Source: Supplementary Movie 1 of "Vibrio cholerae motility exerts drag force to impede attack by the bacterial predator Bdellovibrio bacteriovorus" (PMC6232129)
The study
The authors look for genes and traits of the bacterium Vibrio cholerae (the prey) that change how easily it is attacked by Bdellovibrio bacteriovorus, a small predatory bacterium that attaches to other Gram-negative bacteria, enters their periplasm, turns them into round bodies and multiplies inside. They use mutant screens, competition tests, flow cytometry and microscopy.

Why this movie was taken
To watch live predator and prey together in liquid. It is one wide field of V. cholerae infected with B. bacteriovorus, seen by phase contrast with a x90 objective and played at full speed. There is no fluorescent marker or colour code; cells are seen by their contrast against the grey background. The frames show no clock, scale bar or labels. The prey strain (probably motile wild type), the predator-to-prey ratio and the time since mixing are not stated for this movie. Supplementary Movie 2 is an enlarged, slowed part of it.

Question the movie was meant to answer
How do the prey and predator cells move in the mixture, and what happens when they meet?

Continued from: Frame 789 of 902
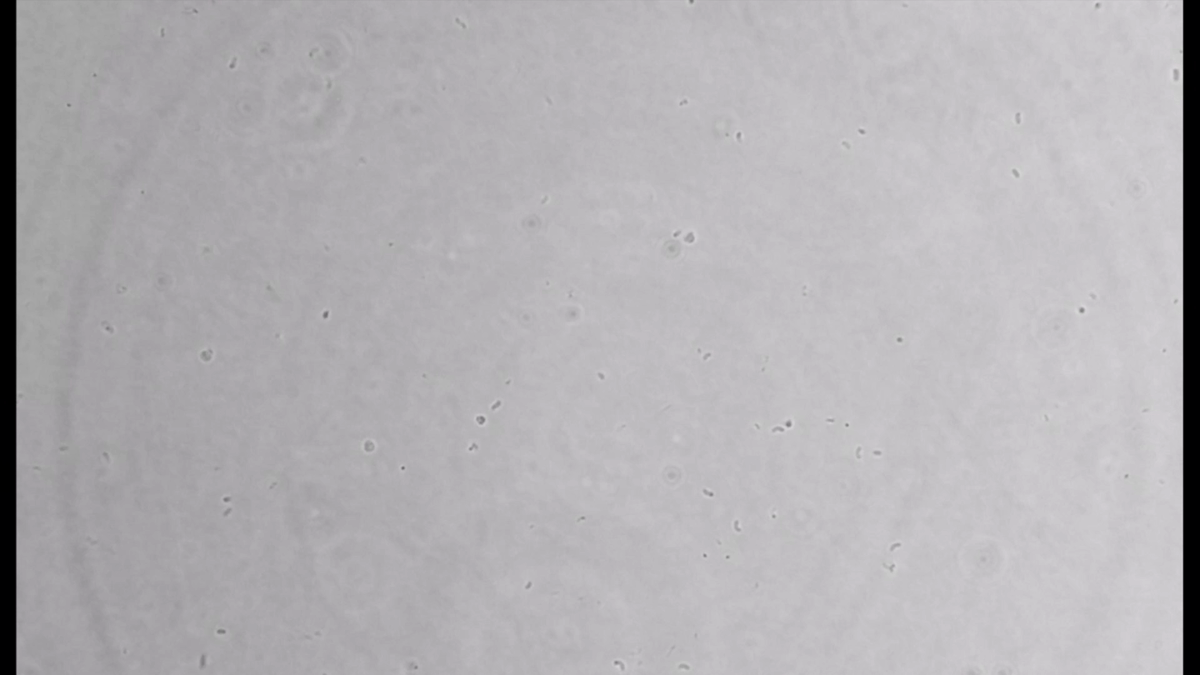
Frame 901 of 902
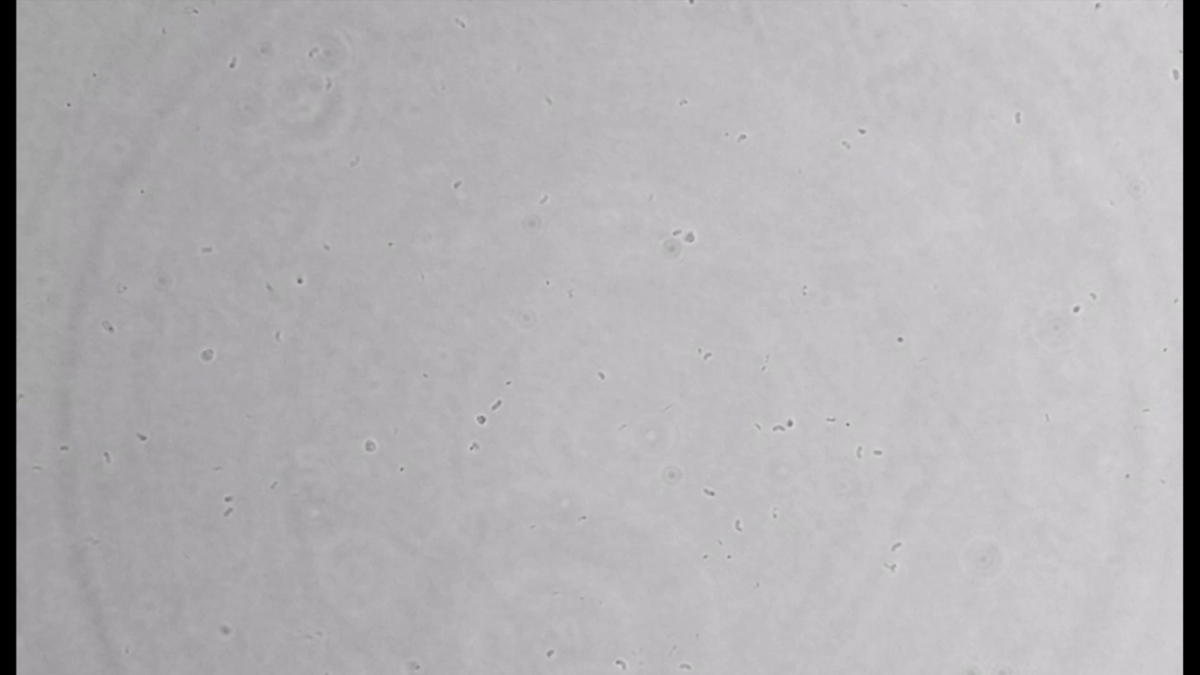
Vibrios keep searching the same patch near the glass to the end, and their close approaches do not become attachment. The compact cell below the halo lengthens into a rod at once, which supports tilting over rounding, and then runs more than one further clockwise circuit. It probably moves on leftward past the knobbed rounded body, lingers and goes up. A swimmer then comes down the right side of that body at about two body lengths and curves away below it. Others follow, up to three at a time, and one nearly touches a resting cell farther left before leaving. None of the visited cells responds.

The wandering rod turns sideways almost in place, consistent with slow rotation near glass. The probable bdelloplasts remain fixed and rounded. The cell that stopped beside the curved rod right of centre early in the recording is still there, compact and dark, and its partner has kept its shape.

This recording therefore shows flagellar search, many brief contacts and one lasting association, but no demonstrable entry or new rounding. It is probably too short and coarse to exclude attacks by tiny *Bdellovibrio*.

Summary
*Bdellovibrio* must find prey by collision before it can attach and enter, so motility sets the encounter rate. At an assumed 25–30 frames per second, the 902 frames cover about 30–36 seconds, far less than the hours a predatory cycle takes.

Most cells stayed settled while a minority of prey-sized cells swam, commonly at very roughly 50 µm per second and up to 80–100 (237–239), assuming 2 µm cells. They turned mostly clockwise: of 53 fast paths followed, 36 curved clockwise and six the other way. The large rounded bodies, probably bdelloplasts present from the start, never moved or visibly changed.

One cell links the main encounters. A two-part swimmer looped around a small resting pair (53–93), touching it by 91, and repeatedly bumped a vibrio that had just stopped nearby (99–125). Probably the same cell then came to rest beside a curved rod right of centre at 181. It stayed to 901, pivoting at 245–249 and becoming compact at about 309–335. The bumped vibrio ran to the central rounded body (137–145), made one more short run (221–229), then only drifted and turned.

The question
The movie answers this partly. It shows how prey-sized cells move: runs, turns, circling near the glass (595–679, 741–839), slow drift, and pivoting in place.

Most meetings are brief. One swimmer skirts a rounded body and leaves (491–519), a drifting cell overlaps a resting pair and leaves (373–381), and a touch at 679 has ended by 681. One meeting lasts, from 181 to the end.

The authors' enlarged Movie 2 covers about frames 54–187 and marks the two-part swimmer as a predator–prey interaction. That makes it the best candidate for prey carrying a predator, but the frames do not separate predator from prey within it. Free predators, entry and rounding are not demonstrated.

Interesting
1. The marked two-part cell probably became the cell that settled beside the curved rod. I am confident of the arrest at 181, and fairly confident of the identity, because two cells overlapped at 123. Its later dark, compact outline matches a vibrio seen end-on and is smaller than the rounded bodies, so tilting is likelier than rounding. A separate recording of the same field (Movie 3) still shows it compact beside the rod. Labelled predators followed for an hour would decide.

2. Clockwise circling also occurs without predators: in the uninfected movie, 14 paths turned clockwise and two the other way. It is therefore probably prey swimming near glass, not a response to attack. In other work MSHA pili produce such orbits, and cells that land come from orbiting ones (PMC4624765). The same behaviour could raise local encounters with neighbours. Motility and pilus mutants would test this.

3. The bumped vibrio swam well before it stopped at about 69, and after 229 showed only slow drift and rotation, ending beside a stationary speck. A motor pause, sticking to glass, or damage by an unseen predator are all possible. Since it first stopped before the bumping, the contact is not clearly the cause; a predator label and membrane-potential dye would help.

